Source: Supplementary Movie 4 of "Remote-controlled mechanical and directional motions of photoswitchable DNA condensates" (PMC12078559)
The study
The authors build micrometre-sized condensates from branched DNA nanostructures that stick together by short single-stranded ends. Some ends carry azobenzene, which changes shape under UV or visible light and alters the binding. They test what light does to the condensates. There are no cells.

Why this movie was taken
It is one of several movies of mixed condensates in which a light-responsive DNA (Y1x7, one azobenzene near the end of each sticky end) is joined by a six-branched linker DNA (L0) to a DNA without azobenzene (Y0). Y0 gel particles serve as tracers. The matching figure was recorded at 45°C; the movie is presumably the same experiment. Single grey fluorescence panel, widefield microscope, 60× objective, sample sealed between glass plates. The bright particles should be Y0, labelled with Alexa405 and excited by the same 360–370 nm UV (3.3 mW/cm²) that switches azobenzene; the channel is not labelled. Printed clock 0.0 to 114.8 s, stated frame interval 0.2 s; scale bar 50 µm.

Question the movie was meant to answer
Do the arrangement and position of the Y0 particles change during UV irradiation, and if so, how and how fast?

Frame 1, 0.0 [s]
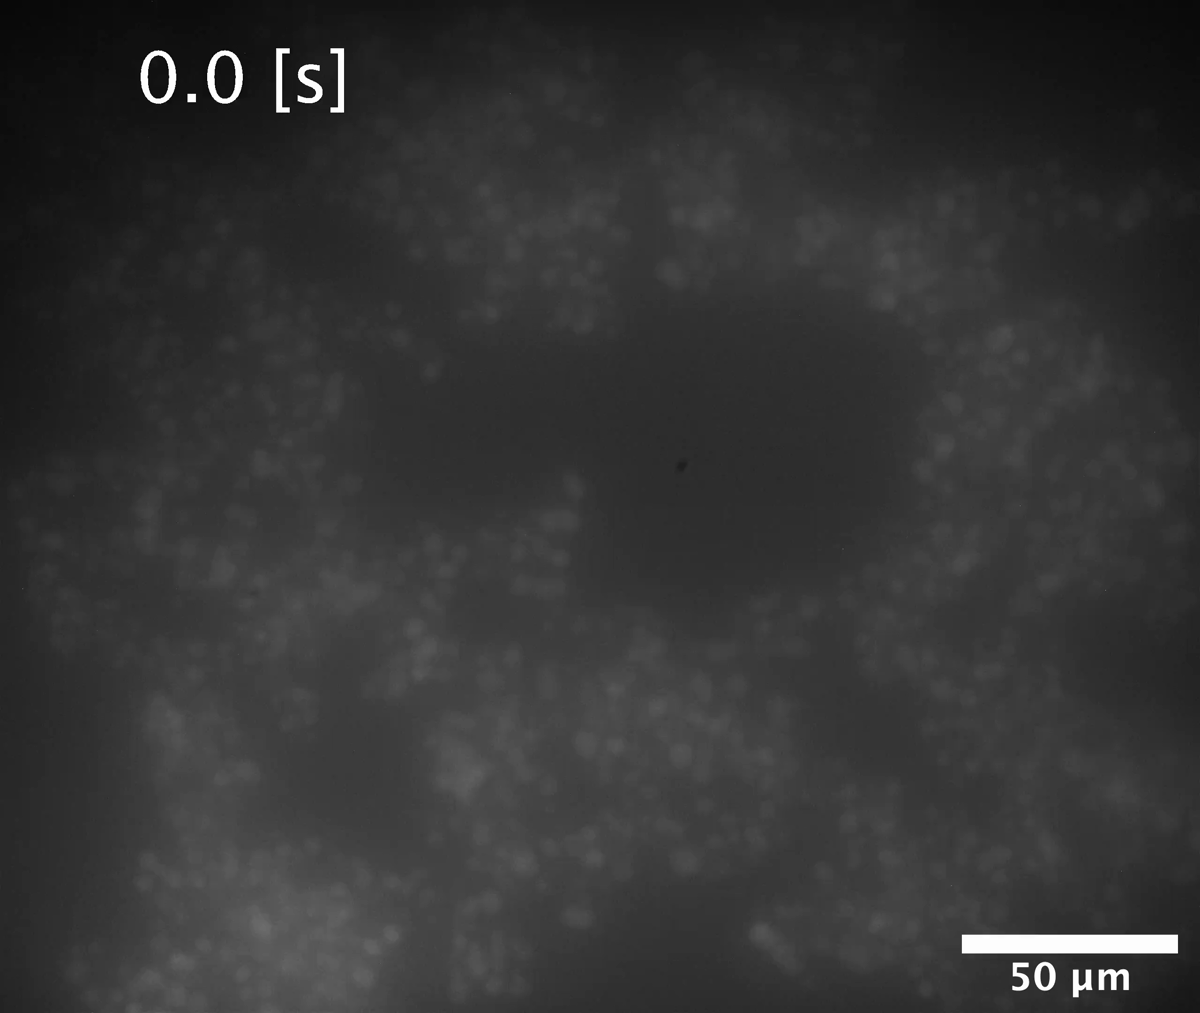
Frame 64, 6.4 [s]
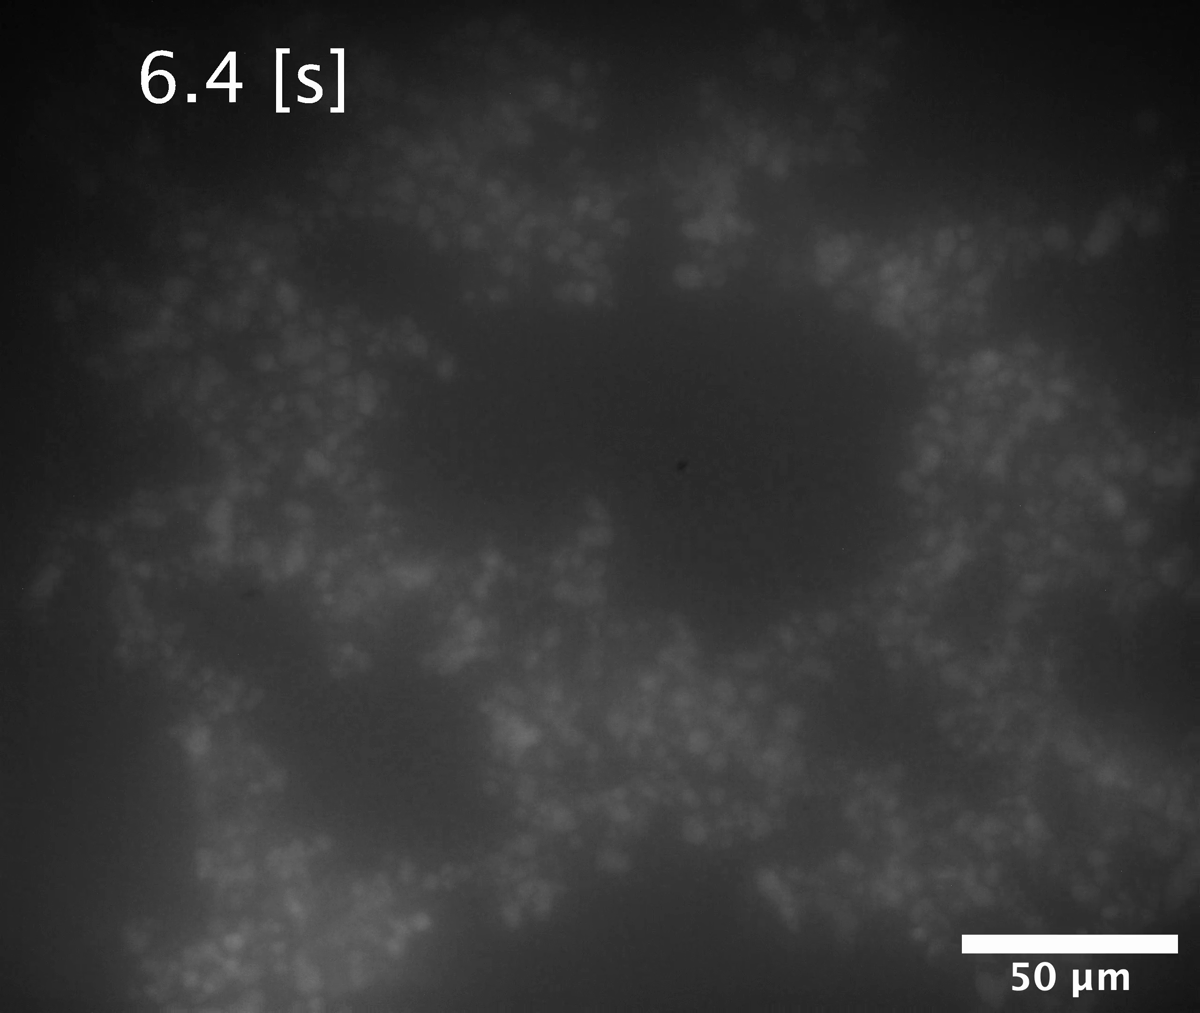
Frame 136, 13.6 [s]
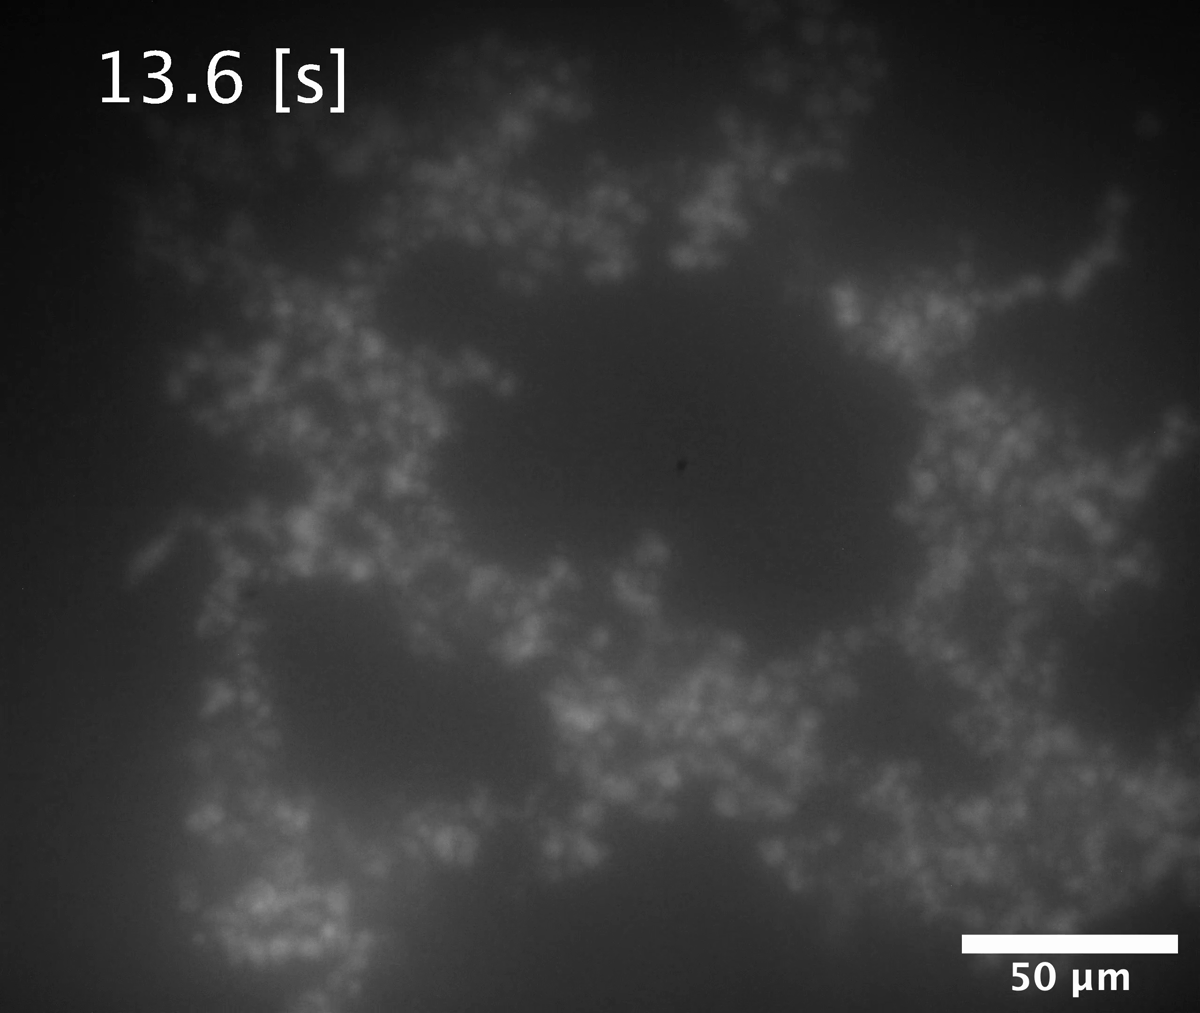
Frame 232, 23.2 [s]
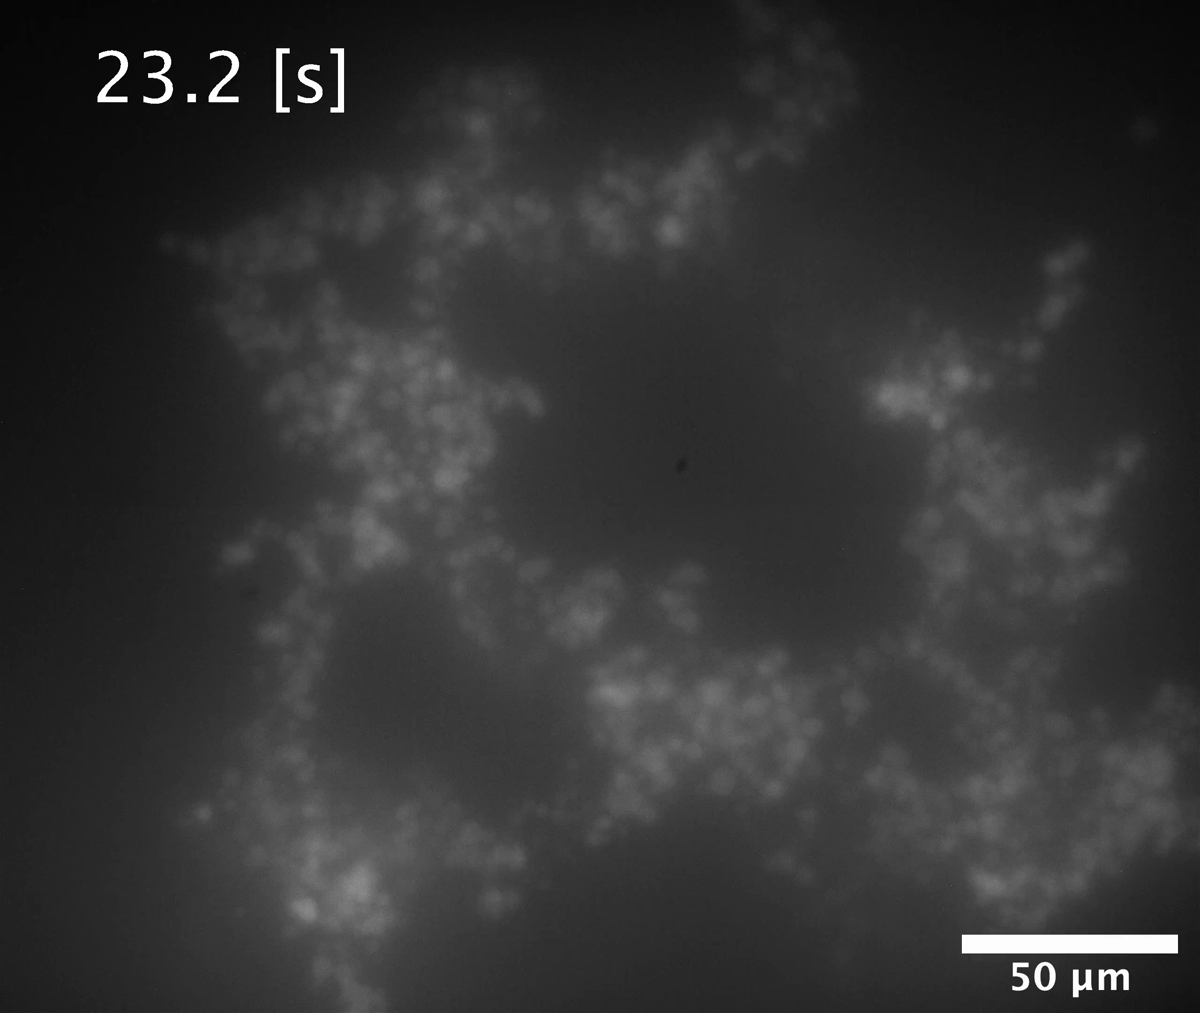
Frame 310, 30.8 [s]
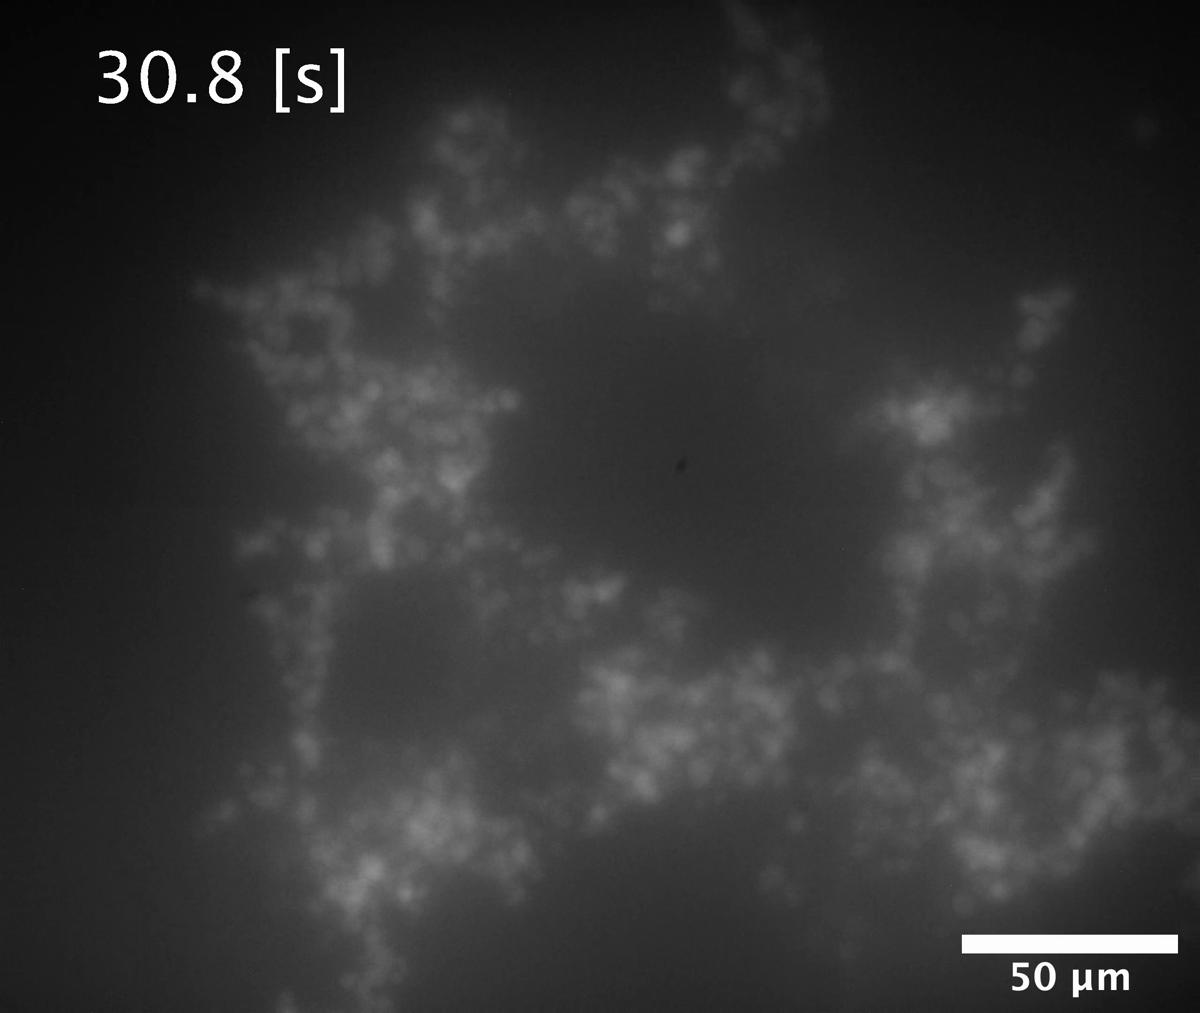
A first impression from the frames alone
UV makes a Y0 network gather into one aggregate instead of releasing its particles. Seen: an open branching Y0 network with a large central gap draws in from several sides and ends as one irregular aggregate in under two minutes. Known: cis-azobenzene weakens pairing, so UV should loosen Y1x7; bond loss alone would predict spreading or release of tracers. Inference: UV softens Y1x7 only part way, so stored or interfacial tension can reel in solid Y0. Light thus triggers long-range contraction with no motor or fuel other than UV. Light-driven flow in the chamber remains an alternative.

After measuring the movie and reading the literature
UV gathers a DNA particle network, as published
In the one movie of this kind, an open network of DNA gel particles under UV light pulls itself into one clump within two minutes, which is the "collapse" behaviour the paper already names, measures and explains by a light-softened DNA phase folding the particles together.

What cannot be tested comes first. The light-responsive DNA is invisible in this channel, and I found no azobenzene-free version of this linked mixture and no inert beads to map fluid flow. The cause of the motion is therefore inferred.

The motion itself is clear, in one network in one movie. An open, branching network of Y0 gel particles is drawn in from several sides and ends as one irregular clump. Its radius of gyration falls from about 90 to 45 µm at three thresholds. Local tracking shows net convergence in 57 of 57 two-second windows, each beyond shuffled vectors. A fixed speck in the optics stays put. The amount is less certain: an intensity-weighted radius falls only from 78 to 54 µm and rises slightly at first, and area factors range from about 0.12 to 0.6 by method.

No other movie shows this mixture collapsing. In Movie 3, with a more strongly weakened DNA, the same tracking finds spreading at 11 of 11 sampled times. The paper's Fig. 6 shows, one field each, no motion at room temperature, convergence at 45°C and slight outward motion at 55°C. In Fig. 2a, single-phase gel rounds up with azobenzene and UV but not with UV alone.

The first reader proposed that UV softens Y1x7 only part way and tension reels in solid Y0. The authors say the same and name the force as surface stress and wetting, drawn step by step in Supplementary Fig. 7b. The direction change with DNA design and temperature favours this over general light-driven flow. But stress stored during assembly would also fit, and the one Y0 cluster that looks detached moves inward at about 1.5 µm/s, through either an unseen tether or moving fluid. I call the interpretation partly supported.

It is not new. Movie 4 is titled as the "collapse" mode, Fig. 5f appears to show this field at four times, and Fig. 6f plots inward mobility against temperature. In the peer review the authors explain that the ring-like start was picked because it displays collapse well.

Two small additions remain. The first 0.8 s are copied frames, so no onset delay can be read. Contraction slows about fivefold near 40 s and then resumes, with only 57-59 % of vectors inward, while blurred strands fold into view. This was counted once, and rearrangement of this particular ring is the simplest reading.

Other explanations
(a) Release of stress frozen into the gel during assembly, about 13 %. It also predicts contraction once bonds loosen; nothing in this movie separates it from surface stress. Untested. 
(b) Fluid flow or convection caused by light, about 8 %. For: one Y0 cluster that looks detached travels inward from (688,153) px at 62 s to (749,376) at 98 s, about 1.5 µm/s (1 of 1 such cluster); an unseen Y1x7 tether or entrainment are both possible. Against: no motion in the room-temperature field and outward motion in another mixture. The decisive bead test cannot be run. 
(c) Lamp heating melting the gel, about 3 %. Against: azobenzene-free gel under UV at 46°C did not round up (one example, different setup), and direction depends on azobenzene position. 
(d) Drift, focus or intensity artefact, below 1 %.

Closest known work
PMC12078559 (opened, the source) is the nearest: same movie, same observation, same partial-softening account; it specifies surface stress and wetting. Left as new: only the unrepeated slowdown near 40 s and the frozen opening frames. PMC13308056 (passages opened): liquid condensates bundle microtubules by capillary bridges; similar force, no light, no DNA gel. PMC10907372 (passages opened): chemical control of DNA nanostar condensate growth and dissolution; no collapse of a second gel phase in the passages read. PMC10539382 (listing only, not opened): condensing oil droplets restructure fibre gels.

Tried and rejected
UV-to-motion delay of about 0.8 s: rejected, the opening frames are copies. Drift, bleaching and saturation: rejected. First feature mask: replaced by a cleaned one at three thresholds. Hole area: unusable because the ring opens and closes in the mask. Flow mapping with free tracers: only one apparently detached cluster and one faint corner spot, not decisive. A first cluster-tracking script failed and was rerun.

